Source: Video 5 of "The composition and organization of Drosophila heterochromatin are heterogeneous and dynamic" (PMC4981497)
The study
The authors look for proteins that bind or regulate Heterochromatin Protein 1a (HP1a), the protein that marks the heterochromatin domain, by purifying HP1a and by an RNAi screen in cultured Drosophila cells. They then image tagged candidates relative to HP1a.

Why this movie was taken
It is one of a set of time-lapse movies, each following one candidate together with HP1a. Here the candidate is FK506-bp1, picked from the HP1a purification. Living cultured Drosophila cells (most likely S2; the caption does not name the line) carry mCherry-HP1a (red) and GFP-FK506-bp1 (green). No treatment is mentioned. Top left: 594 channel, mCherry-HP1a, in grey. Top right: 523 channel, GFP-FK506-bp1, in grey. Bottom left: empty except for the scale bar. Bottom right: colour merge. Deconvolution microscope, 60x objective; 56 frames, about 20 min apart, printed clock 0 to about 18 h 20 min. The authors use mitosis as the landmark to tell G2 from G1. Scale bar 10 µm.

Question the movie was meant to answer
Where is FK506-bp1 relative to HP1a over the cell cycle, and does this change with time?

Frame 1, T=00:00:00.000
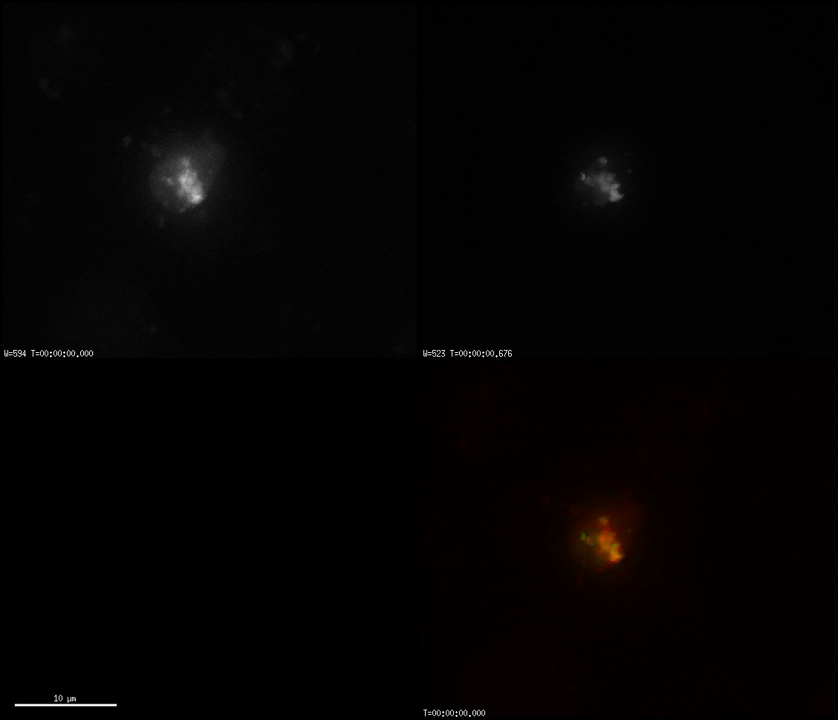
This cultured Drosophila cell keeps its pericentromeric repeats packed in a heterochromatin domain. There, HP1a binds histone H3 methylated at lysine 9, dimerises and recruits partner proteins. From other work, HP1a exchanges rapidly in interphase, and most of it leaves the chromosomes in mitosis and returns as the cell exits. FK506-bp1 is a nuclear FKBP-family prolyl isomerase with a nucleoplasmin-like domain, and related proteins act as histone chaperones. It came down with purified HP1a, but co-purification cannot say where in the nucleus the two meet, or when. Following both through a division should show whether FK506-bp1 stays in the domain or occupies it only in part of the cycle.

The cell is probably in interphase: HP1a fills one irregular, lobed domain about 4–5 µm long, off-centre in a fainter nuclear pool, with no aligned or separating chromosomes. G1, S or G2 cannot be told until it divides. FK506-bp1 is already concentrated in patches, most of them over the HP1a domain and strongest at one end. The match is incomplete, because a few small FK506-bp1 foci sit beside the domain where HP1a is weak. They could be separate heterochromatic blocks or other nuclear sites. Overlap at this resolution does not prove direct binding.

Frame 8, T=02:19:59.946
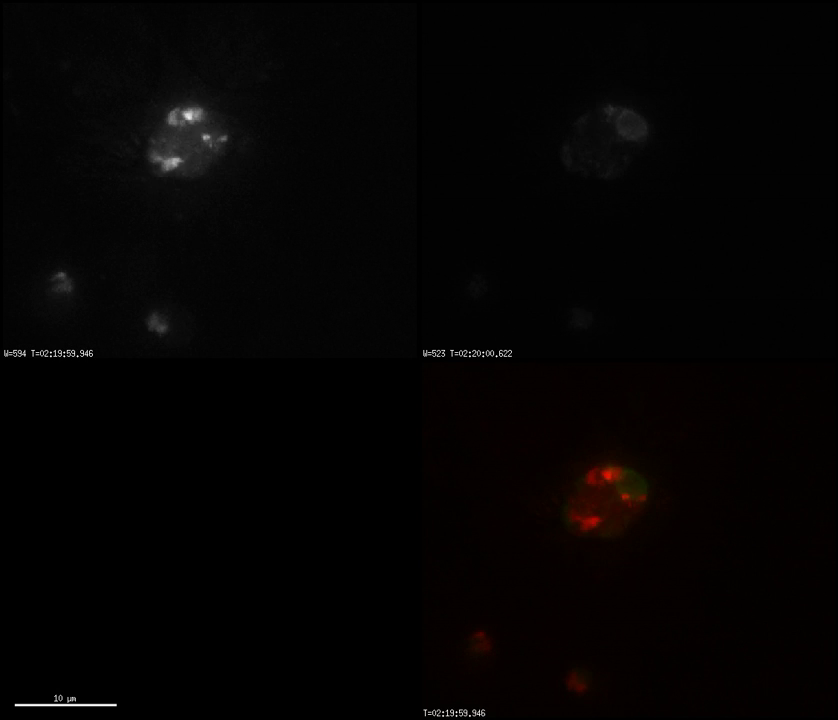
FK506-bp1 has left most of the heterochromatin while HP1a stays on it, in a nucleus that has not yet divided. FK506-bp1 covered the HP1a domain until 01:00 and was weaker there by 01:20. By 02:20 its level on HP1a is about 30% of the starting value, although HP1a itself is as strong as before. The summed signal is similar to that at 01:20, so the protein has mostly redistributed and not been lost or bleached.

What remains fills a sharply rimmed body about 3 µm wide at one pole of the nucleus, lines the nuclear edge and weakly fills the nucleoplasm. The body is HP1a-poor, lies against HP1a blocks and was already present from 00:20. It is probably the nucleolus, since endogenous fly FKBP39, the same protein, is strongly nucleolar (PMC4414354). Its signal has not risen clearly, so FK506-bp1 did not simply pour into it. The bright extra-domain foci seen up to about 01:00 are also gone.

HP1a now forms separate compact blocks at the edge of a nucleus about 8 µm long, with no sister nucleus. Late G2 or prophase fits best. The radiating haze at 01:40 and 02:00 was probably the spread cell base lying in focus: other cells in this study show the same haze without dividing.

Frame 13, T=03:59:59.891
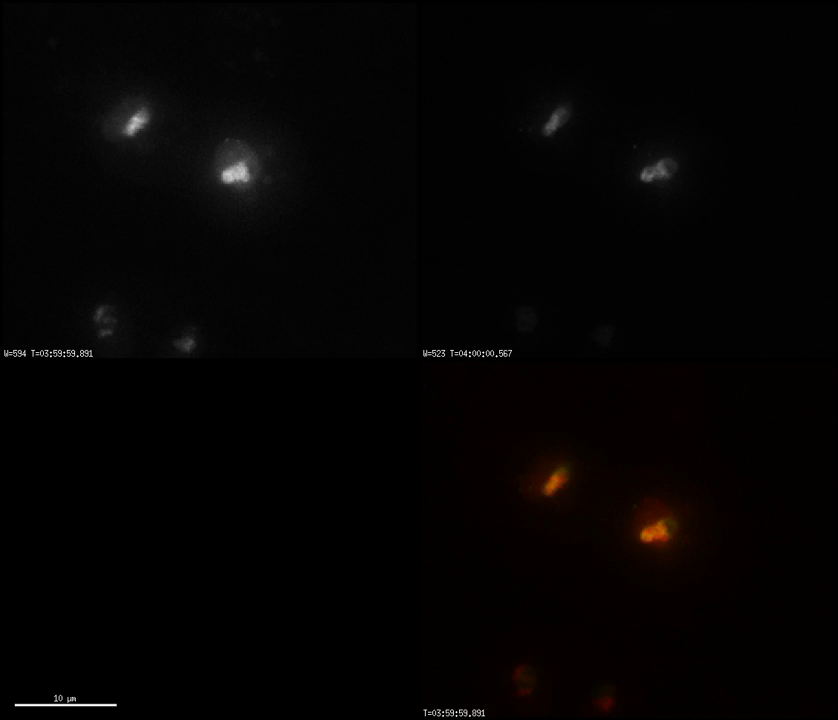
The cell divides, and FK506-bp1 rejoins HP1a as the daughters form. At 02:40 HP1a has left its blocks and spreads through a rounded cell about 13 µm wide, as expected once mitotic chromosomes release it and the nuclear barrier opens. FK506-bp1 is very dim but less evenly spread: it stays about 2.7-fold enriched in a mottled central area, against 1.6-fold for HP1a. Some therefore probably remains on or around the chromosomes.

By 03:00 the cell is elongated and pinched, in late anaphase or telophase. HP1a returns to a small patch in each chromosome mass, while FK506-bp1 forms granules around and beside that patch. The two thus come back side by side at first, perhaps with FK506-bp1 on the chromosome surface as in the perichromosomal layer of other cells, though that is a guess. From 03:20 they share the same masses, which strengthen and compact into one main domain per daughter by 04:00.

FK506-bp1 is then back to the same level relative to HP1a as at 00:00, and stays low in the surrounding HP1a pool. It also fills a small rounded area alongside, probably the re-forming nucleolus. The recovery argues against bleaching as the cause of the earlier loss, which therefore preceded division; phosphorylation could drive it, but that is a guess.

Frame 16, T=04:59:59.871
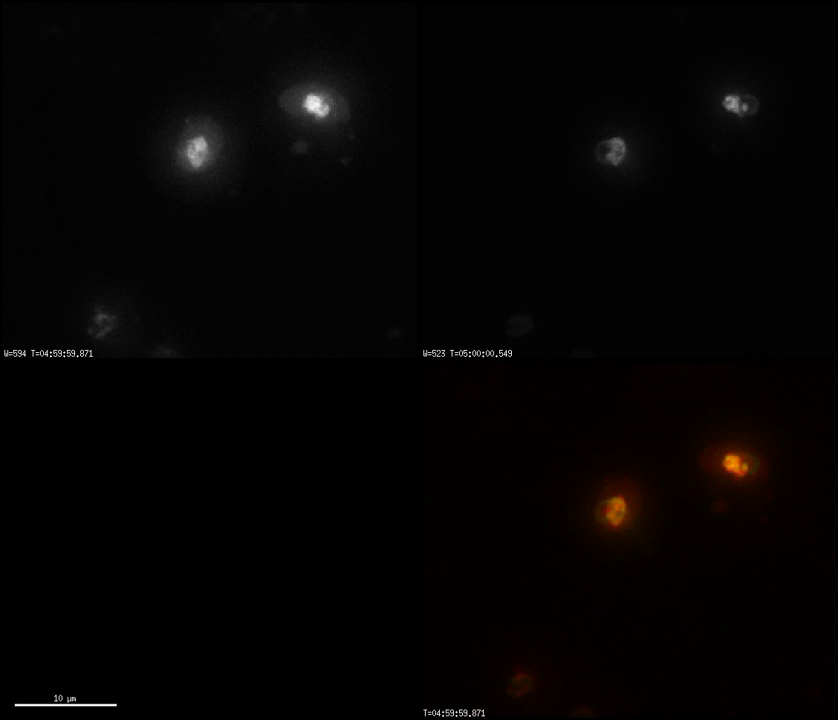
Both daughters keep FK506-bp1 in the HP1a domain through this hour, so the association is sustained after mitosis and not just a brief reloading at mitotic exit. FK506-bp1 holds a nearly constant level relative to HP1a. One daughter's domain brightens in both proteins together and the other's barely changes, which suggests most recruitment was over by about 04:00. The domains change outline from two-lobed to elongated to rounded, but without steady fusion; rotation of these loosely held cells could explain much of that.

FK506-bp1 also fills a second nuclear compartment. By 05:00 it is bright over HP1a and fainter, with a visible rim, in a rounded area beside it. This is probably the nucleolus, which in flies is bordered by pericentromeric heterochromatin. The faint HP1a oval around both, 5–6 µm wide and up to 7 µm long, is much smaller than the dividing cell and is best read as the nucleus.

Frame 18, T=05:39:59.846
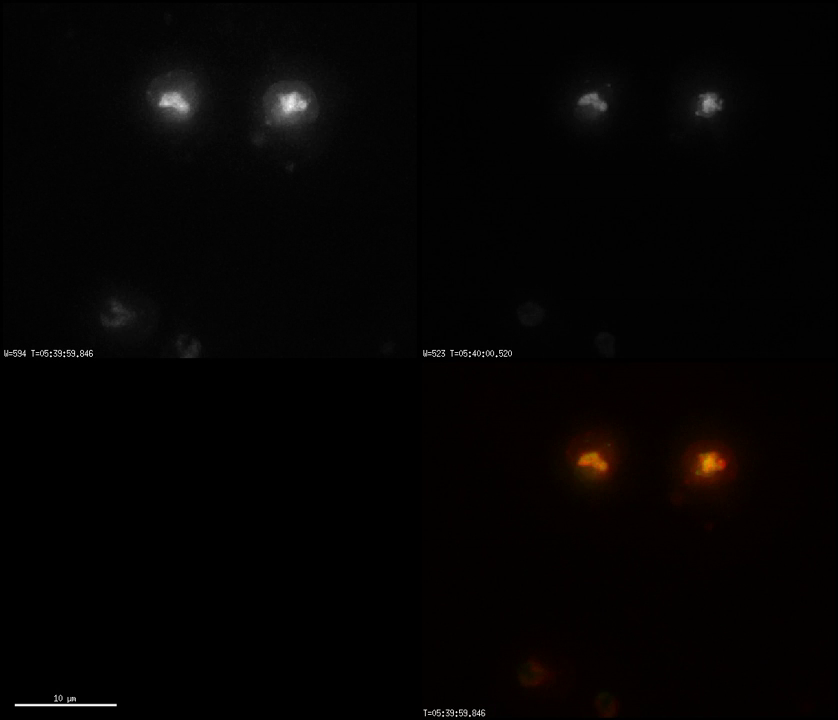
Both daughters still hold FK506-bp1 in the HP1a domain roughly two and a half hours after mitotic exit, so the association persists well into the new interphase. The stage is not marked here. In the movie of this study that includes PCNA, replication foci appear between one and two hours after division, so these cells could already be in S phase.

In one daughter the two proteins trace the same bent band. In the other, FK506-bp1 follows most of a lobed domain but is sparse on one HP1a-rich lobe and forms small foci at the opposite edge. HP1a alone therefore probably does not set where FK506-bp1 accumulates; local chromatin or other partners may matter.

The rimmed FK506-bp1 body beside each domain is no longer distinct. A faint patch remains along the concave side of the bent domain, as expected if heterochromatin caps a nucleolus seen from another angle. The changing domain outlines also fit rotation, since both cells have moved.

The dimmer neighbours differ: FK506-bp1 fills a rounded area fairly evenly, while HP1a forms ragged patches within or beside it. They may be at another cycle stage, or hold too little FK506-bp1 to load heterochromatin visibly.

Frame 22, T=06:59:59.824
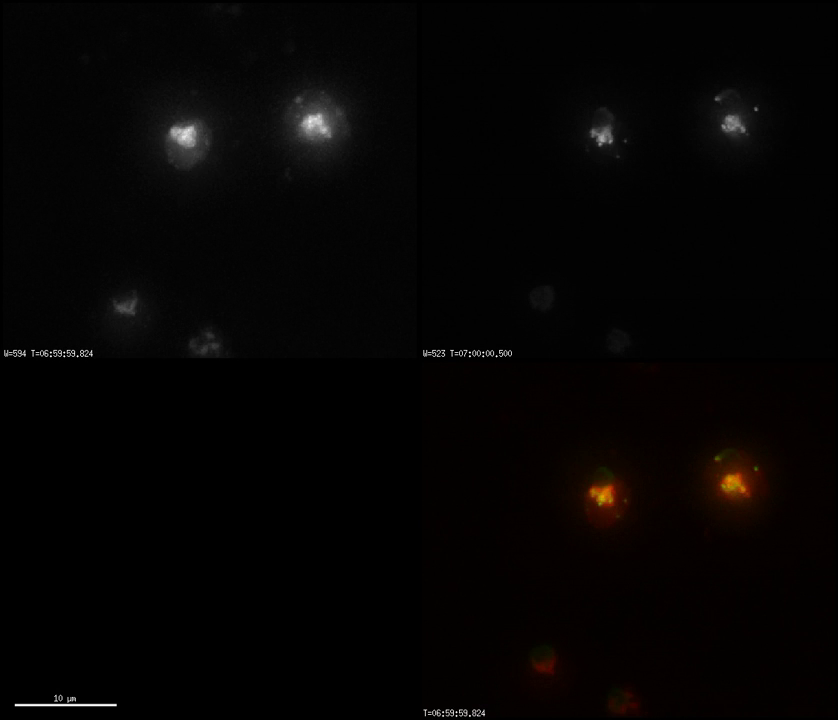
Both daughters keep FK506-bp1 in the HP1a domain about three and a half hours after mitotic exit, while more of it appears in small foci away from the domain. One or two foci near each daughter's domain become clearer from 06:00 to 06:20, and several are present by 07:00. All lie inside the faint HP1a oval or at its edge, so they are probably nuclear, though depth is not resolved. Some, including one in the more distant daughter, sit on weak HP1a spots and may be separate heterochromatin blocks; others have no clear match and could be nuclear bodies or aggregates of overexpressed protein. The mother cell had similar foci before it divided, so they may be a recurring interphase feature.

The rimmed FK506-bp1 compartment is visible again beside both domains, so its earlier loss probably reflected orientation. In each daughter it lies at the margin of the HP1a oval, inside the outline. A nucleolus at the nuclear edge with heterochromatin packed against it fits best. A dim neighbour shows similar geometry, with HP1a along one edge of a round FK506-bp1 area, but without FK506-bp1 enrichment there.

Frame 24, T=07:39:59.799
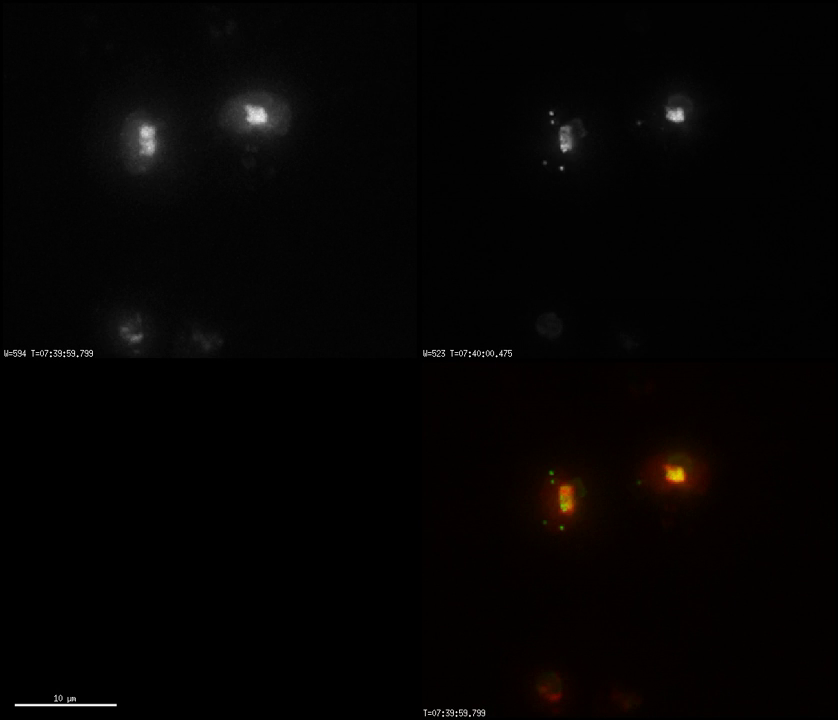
Both daughters keep FK506-bp1 in the HP1a domain more than four hours after mitotic exit, so the association is stable in interphase, with no sign of the separation seen before division. FK506-bp1 follows the bent band and ragged patch of HP1a at 07:20, then the short bar and compact block at 07:40. It has also become slightly stronger relative to HP1a than just after division. The domains may be compacting, but two time points cannot separate this from rotation.

The FK506-bp1 foci are probably nuclear. By 07:40 one daughter has four or five, outside the rimmed compartment and towards the edge of the faint HP1a oval but not beyond it, mostly without matching HP1a spots. Small bodies at the nuclear edge or aggregates of excess tagged protein both fit; a cytoplasmic focus lying above the nucleus cannot be excluded. The other daughter is different: an HP1a spot still coincides with an FK506-bp1 focus at 07:20 but is not distinct at 07:40, so it may have joined the main domain or left focus.

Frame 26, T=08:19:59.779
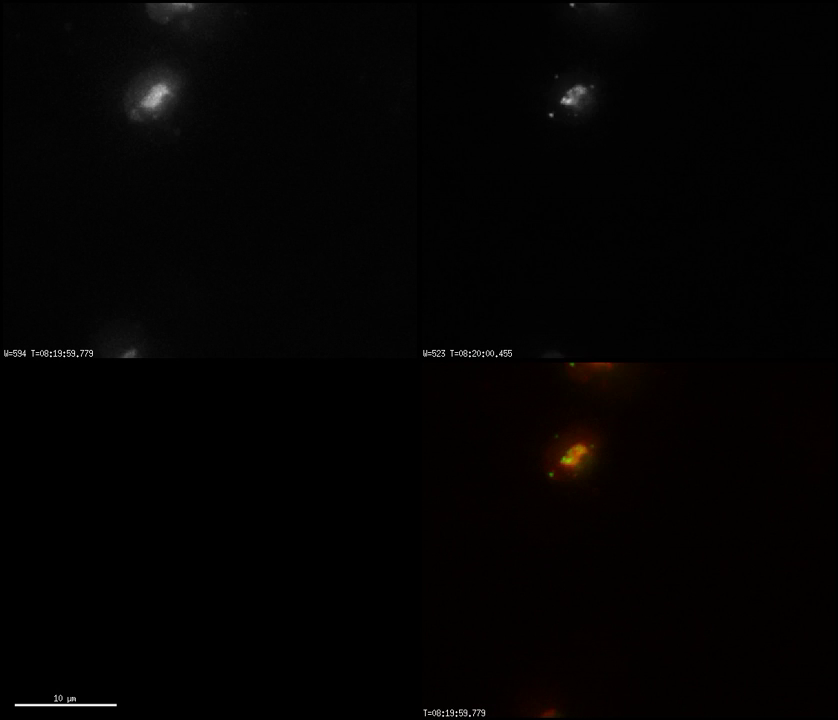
FK506-bp1 remains in the HP1a domain about five hours after mitotic exit, but the two proteins are not distributed alike within it. In the daughter with several FK506-bp1 foci, HP1a forms a fairly continuous short bar, while FK506-bp1 is granular. It is brightest at one end at 08:00, where HP1a is not at its strongest, and still uneven at 08:20. This strengthens the idea that FK506-bp1 favours part of the heterochromatin, perhaps particular repeats or partners, rather than simply following HP1a amount; the slight blur at 08:20 limits finer comparison.

The outlying foci persist without clear HP1a matches but change arrangement, as expected for mobile granules or a turning cell.

The sisters swing around each other while staying roughly 10 µm apart, so they may still be in contact or linked, though this is a guess. The other sister still shows strong overlap at 08:00, then largely leaves the field by 08:20, so its loss of signal is not biological.

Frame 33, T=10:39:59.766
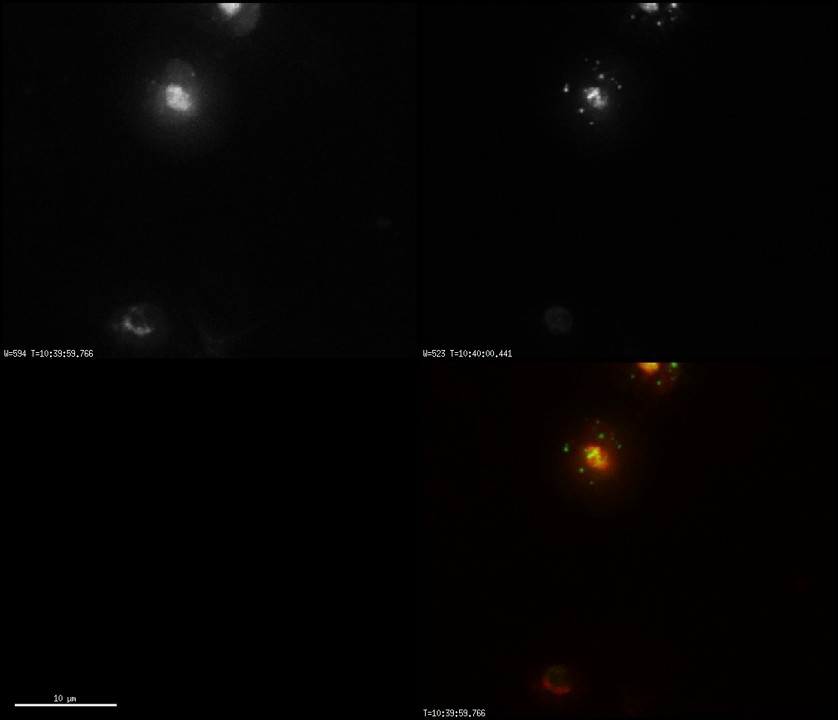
Both sister cells keep FK506-bp1 in the HP1a domain about seven hours after mitotic exit, while more of the protein collects in separate foci. In this study's PCNA movie, replication foci are abundant at this interval after division, so these cells are probably in S phase, yet the overlap has not broken down.

Within the domain FK506-bp1 remains uneven. At 10:00 it is strongest at the two ends of a bent HP1a body, and by 10:40 it forms a bright bar and patches inside a compact one. This supports selective enrichment, although rotation probably changes the outline.

The foci number three or four at 08:40 and eight or nine by 10:40, still mostly without clear HP1a matches; the probable sister, back in view, has several too. The summed FK506-bp1 signal of the followed daughter rises by about a quarter over the same time, so newly made tagged protein may feed them, though focus affects the count. They ring an area about 6 µm wide that matches the faint HP1a oval, so they probably lie in the nucleus, many near its edge.

A dim neighbour keeps weak FK506-bp1 in a round area bordered by an HP1a crescent, without matching enrichment.

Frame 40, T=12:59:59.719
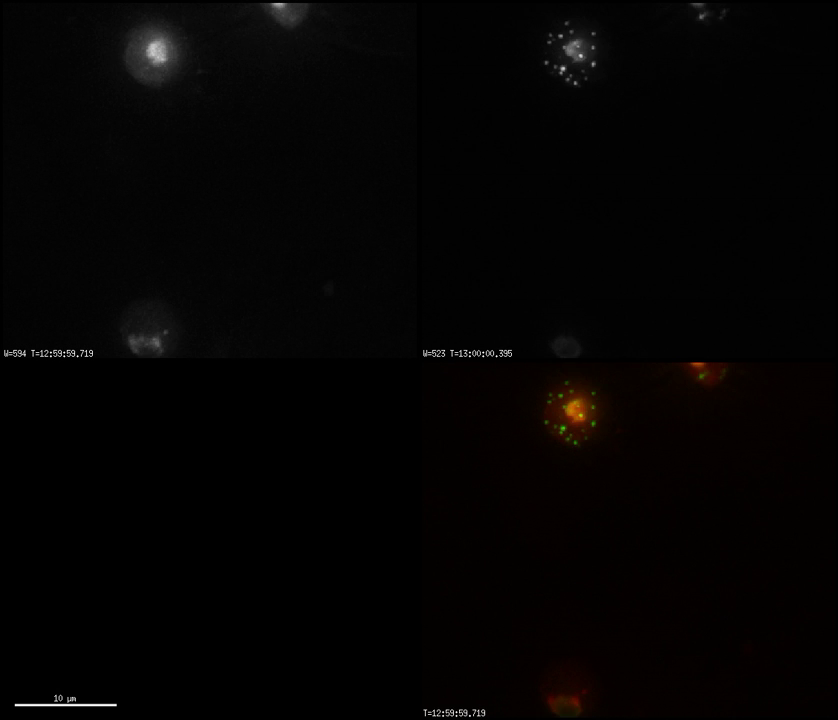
FK506-bp1 still occupies the HP1a domain about nine and a half hours after mitotic exit, but the balance in this daughter has shifted toward the outlying foci. There are eight or nine at 10:40, about 17 by 12:20 and a similar number at 13:00. The foci's share of the nuclear signal rises from about a tenth to a fifth, while the domain's share falls. The summed signal rises by less than a tenth, so some FK506-bp1 has probably moved out of heterochromatin, although a changing focal plane could contribute. By 13:00 most foci outshine the average of the domain. HP1a stays compact, with no sign of mitosis or of FK506-bp1 leaving for a separate round body.

The foci remain mostly HP1a-poor and lie inside the faint HP1a disk or along its edge. The disk, now sharply outlined and about 6.5 µm across, is probably the nucleus; a nuclear-envelope marker would settle whether the outer foci touch it.

The probable sister is mostly out of view. From 11:40 to 12:40 its visible part is a radiating haze, probably the spread cell base, and foci are visible again at 13:00, so nothing suggests it has divided.

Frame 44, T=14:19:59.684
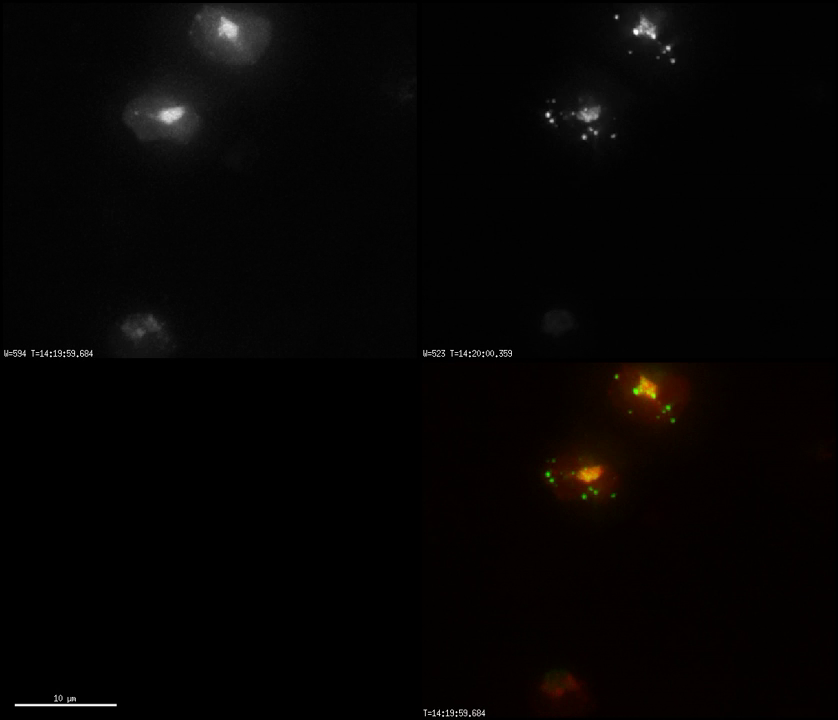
FK506-bp1 stays in the HP1a domain about eleven hours after mitotic exit, and the shift toward outlying foci has not continued. Foci in the followed daughter fall from about 16 at 13:00 to roughly a dozen by 13:20 and stay near that number, holding a similar share of the signal, while FK506-bp1 still fills most of the compact domain. Fewer foci could mean fusion, dissolution or a different focal plane. The probable sister, back in view from 14:00, shows the same strong overlap, with more FK506-bp1 relative to HP1a, plus several foci, one or two of them against the domain.

At 13:40 and 14:00 most foci lie on the side away from the domain. By 14:20 the faint HP1a area is angular and about 8 µm long, with foci inside it and along its margins. Both fit a nucleus with heterochromatin packed to one side. The followed daughter's HP1a oval now covers 34–39 µm², against about 25 µm² three hours after division, so the nucleus has probably grown during interphase.

Neither cell shows HP1a dispersal or FK506-bp1 leaving the domain, so there is no sign of approaching mitosis.

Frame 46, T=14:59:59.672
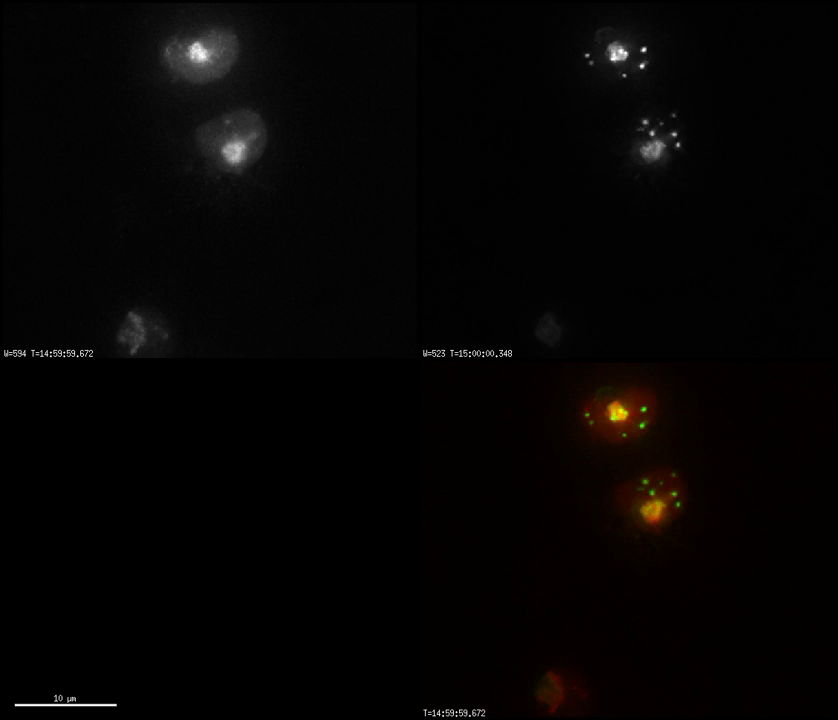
FK506-bp1 stays with HP1a in both cells more than eleven hours after mitotic exit, so interphase association still holds. The followed daughter's HP1a domain goes from an irregular bar at 14:40 to a rounded body at 15:00, with FK506-bp1 spread through it. The probable sister's domain also looks rounder, with small FK506-bp1-rich spots inside it. Rotation could explain the shapes, and there is no sign of mitotic HP1a release.

In the followed daughter, FK506-bp1 also forms a faint halo 3–4 µm wide around the domain, which lies at one edge of the faint HP1a oval. The halo is probably the nucleolus seen through or beside its heterochromatin cap. All eight or so foci lie outside the halo but within the oval. They are thus probably in the nucleoplasm, away from both nucleolus and main heterochromatin, though neither compartment is marked.

One focus there coincides with a weak HP1a spot, so the foci are not all free of HP1a; it could be shared aggregate or a small chromatin block.

